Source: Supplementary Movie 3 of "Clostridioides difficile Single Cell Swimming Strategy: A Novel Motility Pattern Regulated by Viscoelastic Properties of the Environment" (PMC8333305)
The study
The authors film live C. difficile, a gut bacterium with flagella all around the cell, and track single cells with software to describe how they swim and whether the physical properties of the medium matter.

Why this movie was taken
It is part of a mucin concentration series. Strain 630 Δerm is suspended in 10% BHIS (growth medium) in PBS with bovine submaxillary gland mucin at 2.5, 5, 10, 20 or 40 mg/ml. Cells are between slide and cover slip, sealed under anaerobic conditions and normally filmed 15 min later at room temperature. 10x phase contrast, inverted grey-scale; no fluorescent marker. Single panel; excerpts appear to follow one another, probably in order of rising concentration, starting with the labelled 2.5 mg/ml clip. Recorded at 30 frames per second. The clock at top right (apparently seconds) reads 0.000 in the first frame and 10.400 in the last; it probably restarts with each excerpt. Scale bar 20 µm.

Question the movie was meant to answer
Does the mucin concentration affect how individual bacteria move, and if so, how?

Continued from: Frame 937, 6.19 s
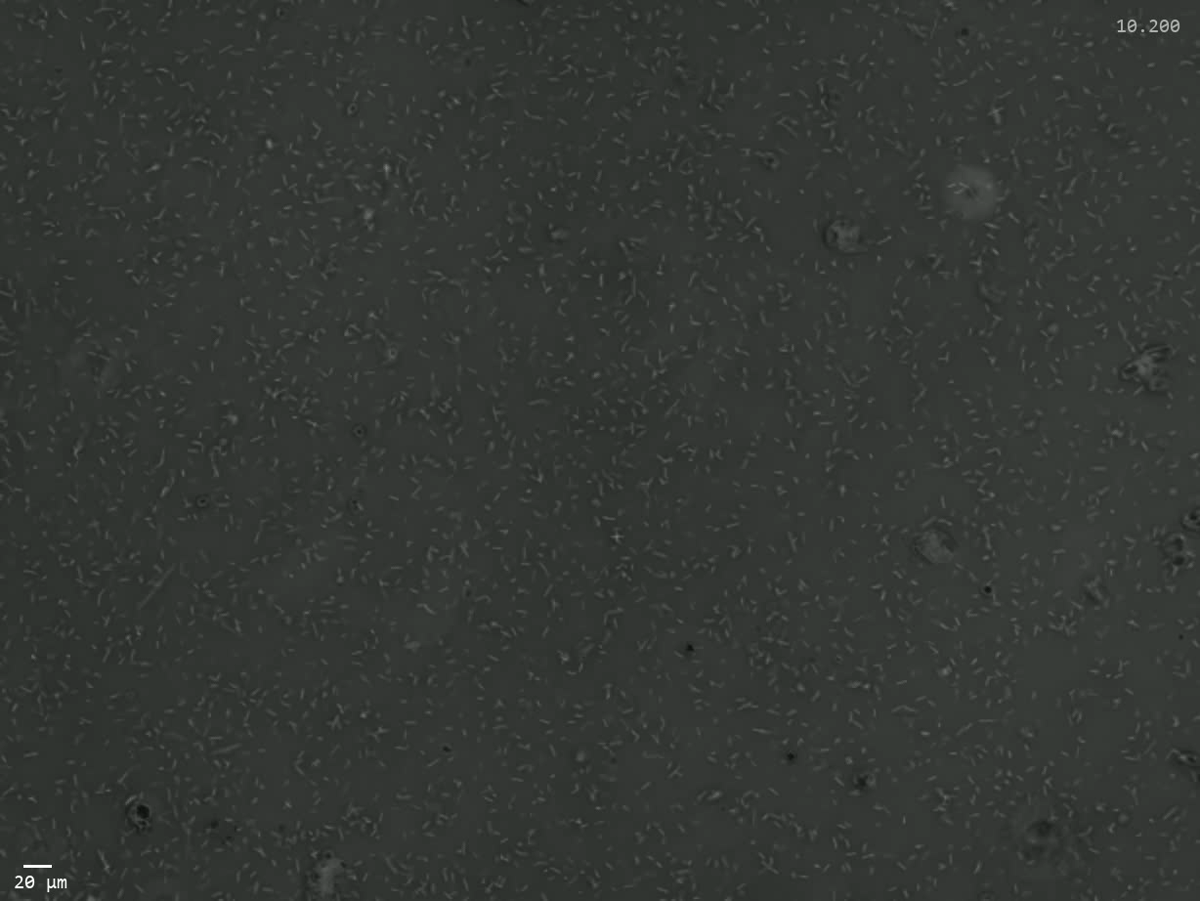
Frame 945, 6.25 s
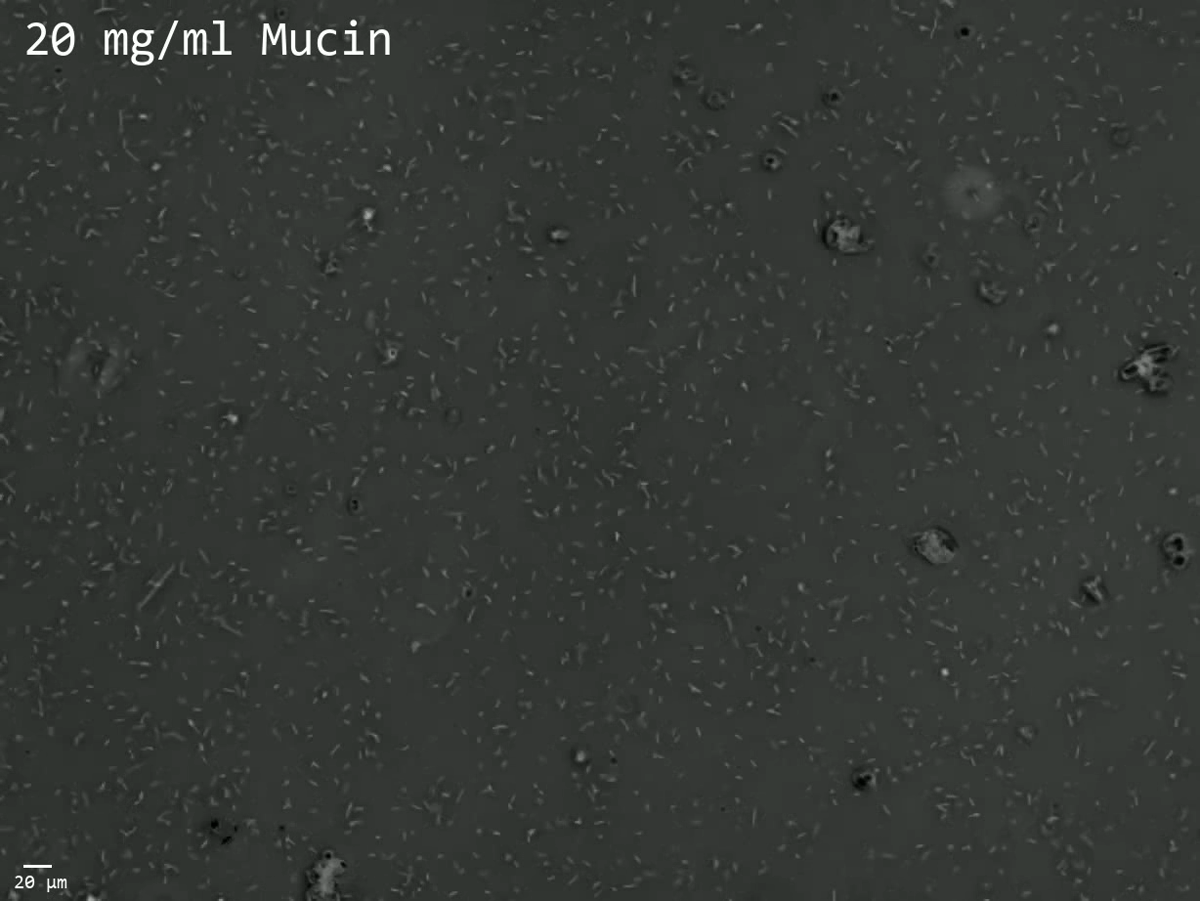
The *C. difficile* population at 20 mg/ml mucin is now seen on its own. The apparent loss of cells is only the 10 mg/ml preparation finishing its fade, not death or clearance.

Even at eight times the starting dose, the rods remain mostly separate and point in all directions, so this mucin has neither clumped them into large aggregates nor combed them into alignment. The label confirms that the rounded and irregular bodies belong to this preparation. They are probably incompletely dissolved mucin or debris, and the rods do not crowd around them, so there is no sign of strong binding or attraction to this material.

Chains this concentrated should overlap more and raise viscosity, but purified commercial mucins often fail to gel like native mucus, so the medium's stiffness cannot be assumed. Whether these cells swim more freely or are being held back needs the following frames.

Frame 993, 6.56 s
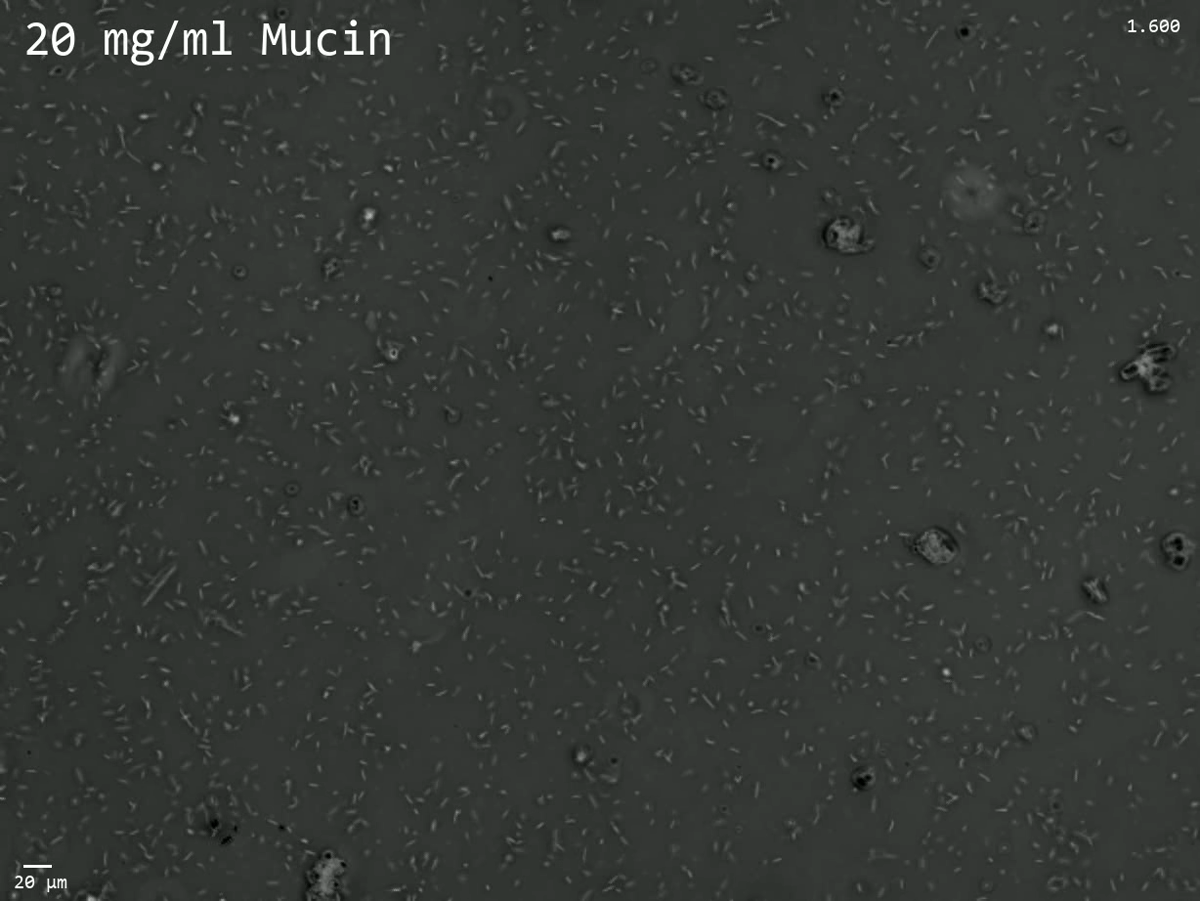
At 20 mg/ml mucin, *C. difficile* cells make sustained directed runs. Over 1.6 s on the clock, rods glide along their long axis on smooth, gently curving paths, most at about 6-9 µm/s, and about nine in ten do so without reversing. A third of those followed throughout move more than 10 µm, in a time when cells at 10 mg/ml would have gone out and come back. The motion is almost entirely along the body, far beyond the 1-2 µm that diffusion allows, so flagella are driving it.

The runs share no heading. The mucin or debris bodies among the cells hold position to within about a micrometre, so flow is not carrying the rods.

An eightfold rise in mucin has therefore not jammed these flagella. It goes with much less frequent reversal, while speed within a run is only modestly higher than before. In *E. coli*, added polymer suppresses tumbling through viscosity and raises speed through elasticity, which damps body wobble (PMC4938119); something similar may act here. The rods do not build up around the bodies, which argues against strong attraction to them.

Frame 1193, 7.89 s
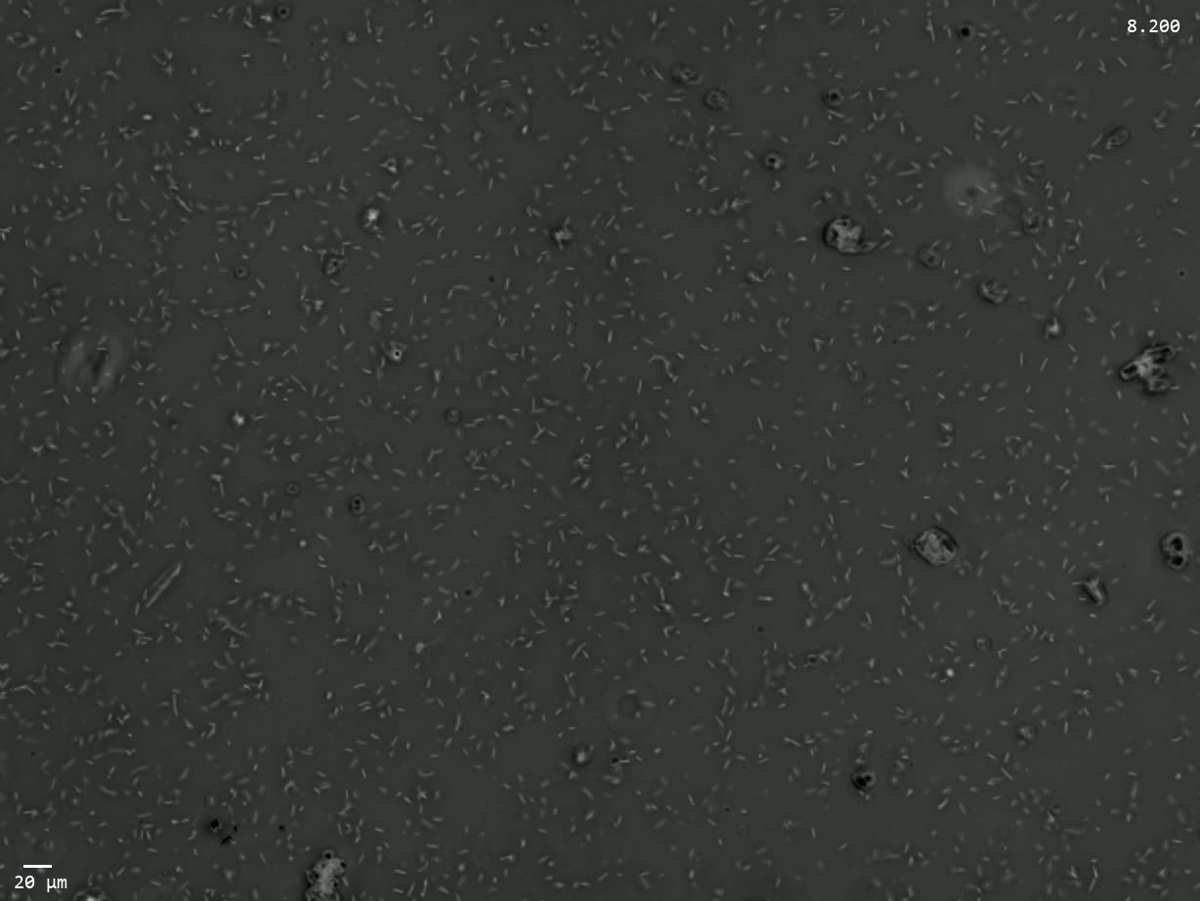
At 20 mg/ml mucin, *C. difficile* cells keep swimming in long runs throughout these 6.6 s on the clock, with no sign of slowing or jamming. Their typical speed is about 7 µm/s, the faster quarter exceed 9 µm/s, and nearly three-quarters of the tracked rods never reverse while followed. Those that do go several micrometres first and reverse only about once in 8 s overall, compared with nearly once a second at 10 mg/ml. Paths bend gradually, to either side equally often, so the cells lose their heading mainly by slow turning and not by abrupt tumbles.

The result is real transport: many cells travel 10-40 µm, enough to exchange members between neighbourhoods and dissolve small groupings. Headings remain random. Several small bodies creep about 2-3 µm the same way while larger ones stay fixed, revealing a slow drift of roughly 0.4 µm/s, far too weak to carry the cells.

Mobility is not universal. About a fifth of rods shift less than 3 µm in 3 s, perhaps because they are attached to glass, have idle motors or happened to reverse. Cells are as dense beside the bodies as away from them, so there is still no sign of strong binding or attraction.

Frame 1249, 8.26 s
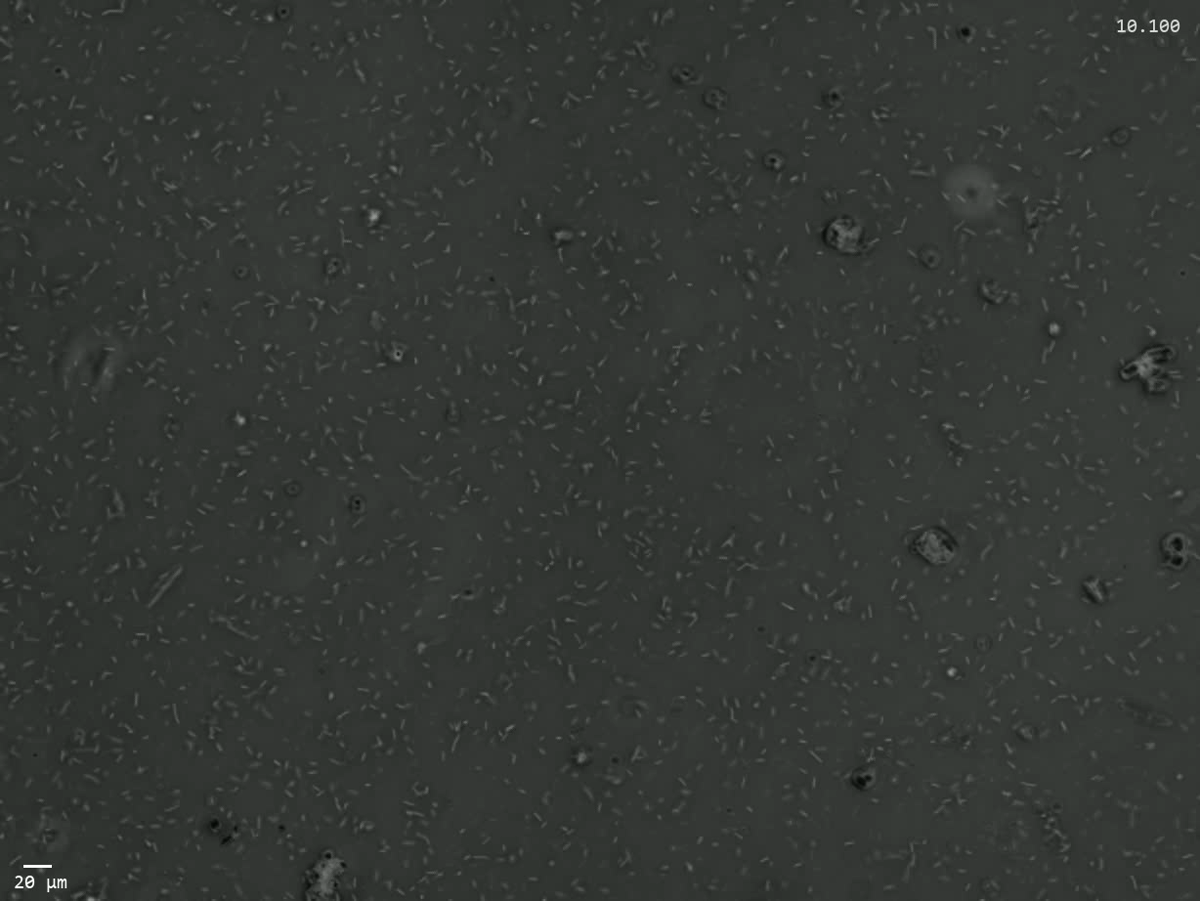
Directed swimming at 20 mg/ml continues to the end of this excerpt without slowing. In the last 1.7 s on the clock, *C. difficile* rods still run at about 6-8 µm/s, nearly nine in ten without reversing, and more than a third of those followed cover over 10 µm. The large mucin or debris bodies stay put and the smaller ones creep less than a micrometre, so neither flow nor diffusion in a thickened medium explains this travel. The rods share no heading, so each is driven by its own flagella. A steady pattern over about 10 s suggests that it is set by the medium, not by a passing response to preparation.

Rods pass close to the bodies, but across this excerpt they are no denser there than elsewhere, which fits chance encounters better than firm binding.

The paler cells and faint new shapes at the end mark the start of a dissolve, probably to 40 mg/ml, not cells leaving focus or dying.

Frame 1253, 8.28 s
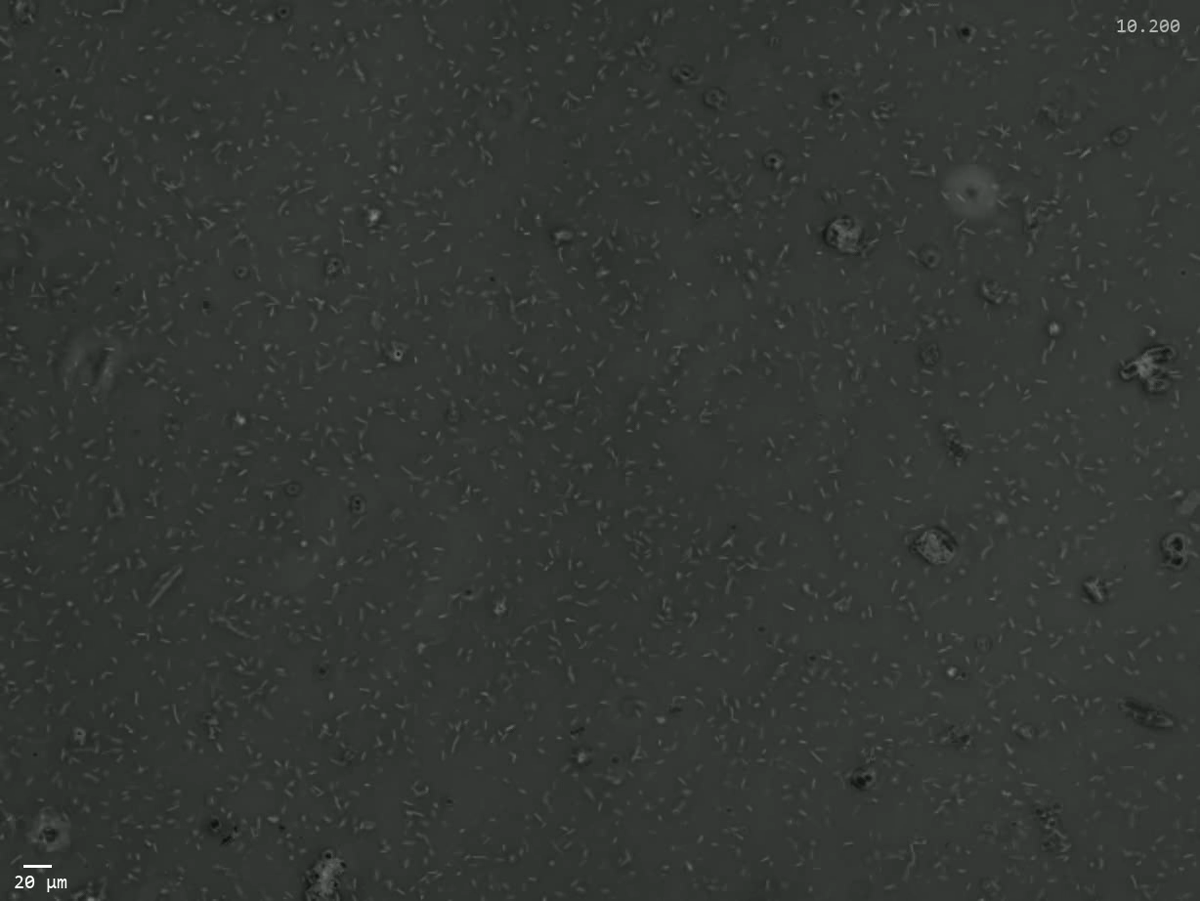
No biological change occurs here: the 20 mg/ml *C. difficile* population is fading into another preparation, probably 40 mg/ml. The fainter rods are not dying, and the extra ones are neither growth nor recruitment.

The 20 mg/ml cells still showing through, including the rods beside the large oval mucin or debris body, keep nearly the same places and angles over this 0.1 s on the clock. A cell running at 7 µm/s would advance only about 0.7 µm, so this fits continued propulsion as well as rest.

The elongated body and other irregular ones strengthening among the cells come from the incoming preparation. They are probably undissolved mucin or debris, not newly formed bacterial aggregates. Whether *C. difficile* still swims there needs a frame without the overlap.

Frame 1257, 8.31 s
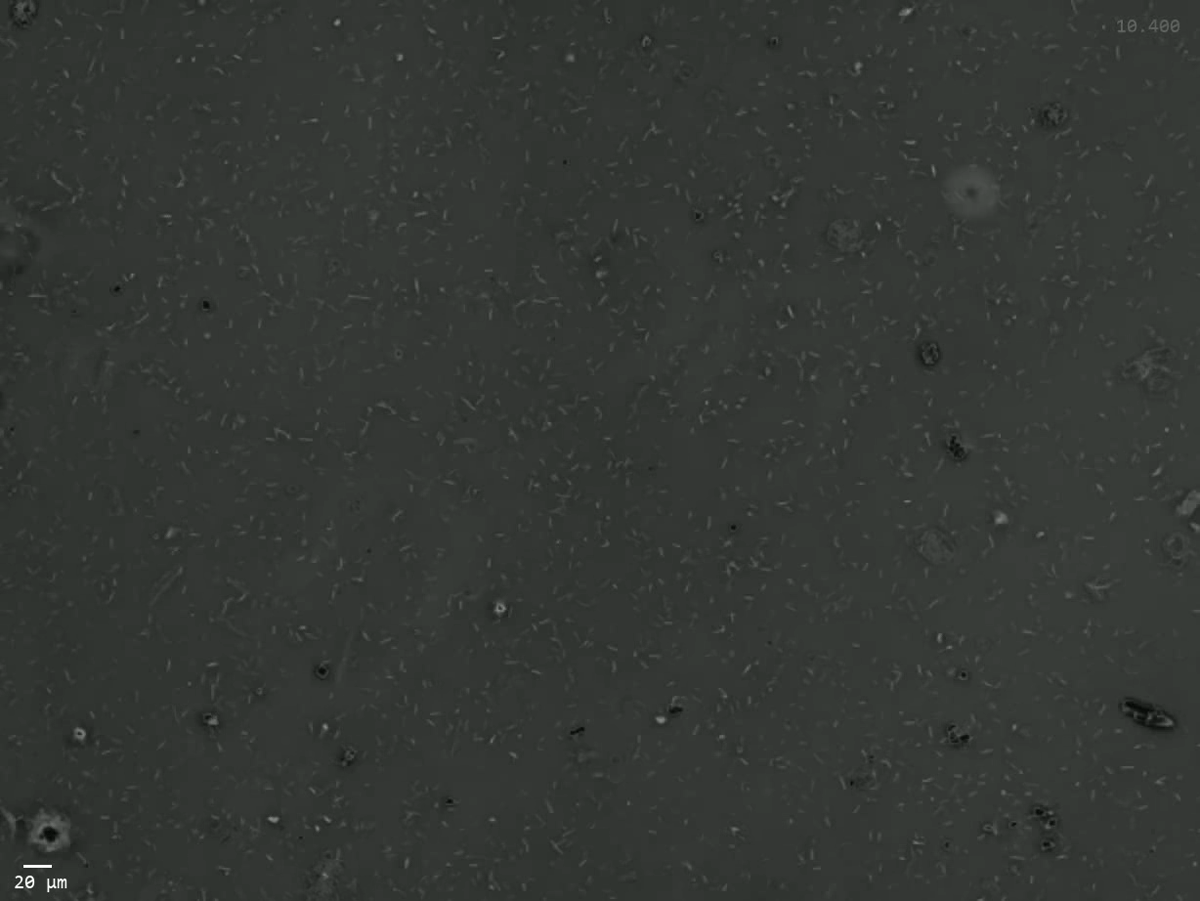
The *C. difficile* population itself shows no detectable response here, because the 20 mg/ml cells are giving way to a separate preparation, presumably 40 mg/ml although no label is visible yet. The bodies of the old preparation, such as the large oval one, fade in place, so mucin is not dissolving and cells are not being lost.

The incoming rods already look well dispersed and randomly oriented, with no large bacterial clumps or mucin-aligned rows, but remnants of the old population prevent a density comparison. The elongated body is nearly 40 µm long, far larger than a single rod, and is probably debris or undissolved mucin.

The pale round halo keeps its place and strength through every switch of preparation, so it is dirt in the optics and not a mucin body. Whether flagella can still drive cells through this medium remains open, since old and new cells cannot be separated over 0.2 s on the clock.

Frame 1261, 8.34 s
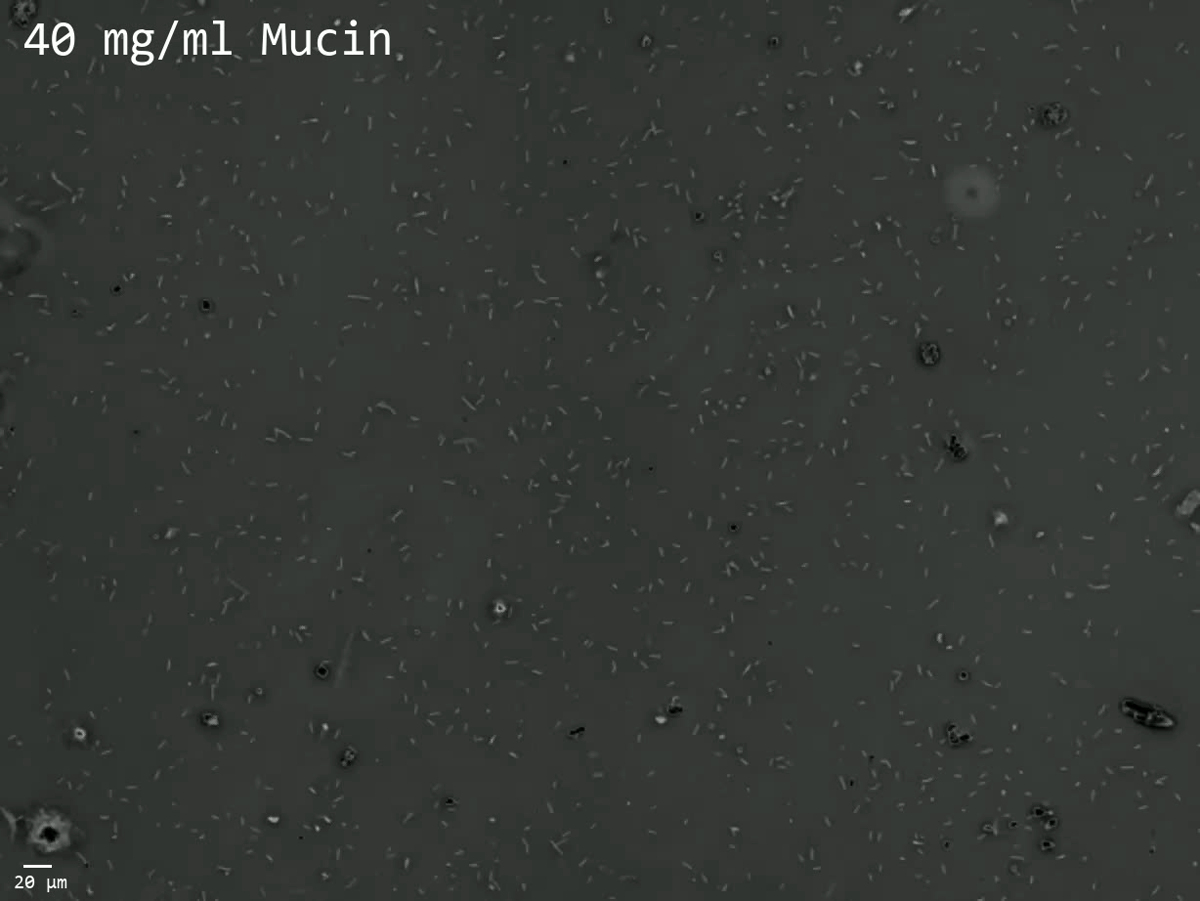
The *C. difficile* population at 40 mg/ml mucin, now confirmed by the label, is seen on its own. The apparent loss of cells is the 20 mg/ml preparation finishing its fade, so it reflects neither death nor dispersal.

At sixteen times the starting dose, the rods remain mostly separate and point in all directions. Only small loose groups and a few V-shaped pairs are present, so even this much mucin has not gathered the cells into large aggregates or aligned them. The compact dark bodies and the elongated one belong to this preparation, and rods do not crowd around them, which gives no hint of strong attraction.

Mucin chains should overlap most here, so drag and elastic resistance are probably highest. If drag dominates, rods should barely shift in the coming seconds. If the mesh gives flagella purchase, cells should make longer directed runs. Rods that hold position through the fade cannot decide this, because the interval is too short.

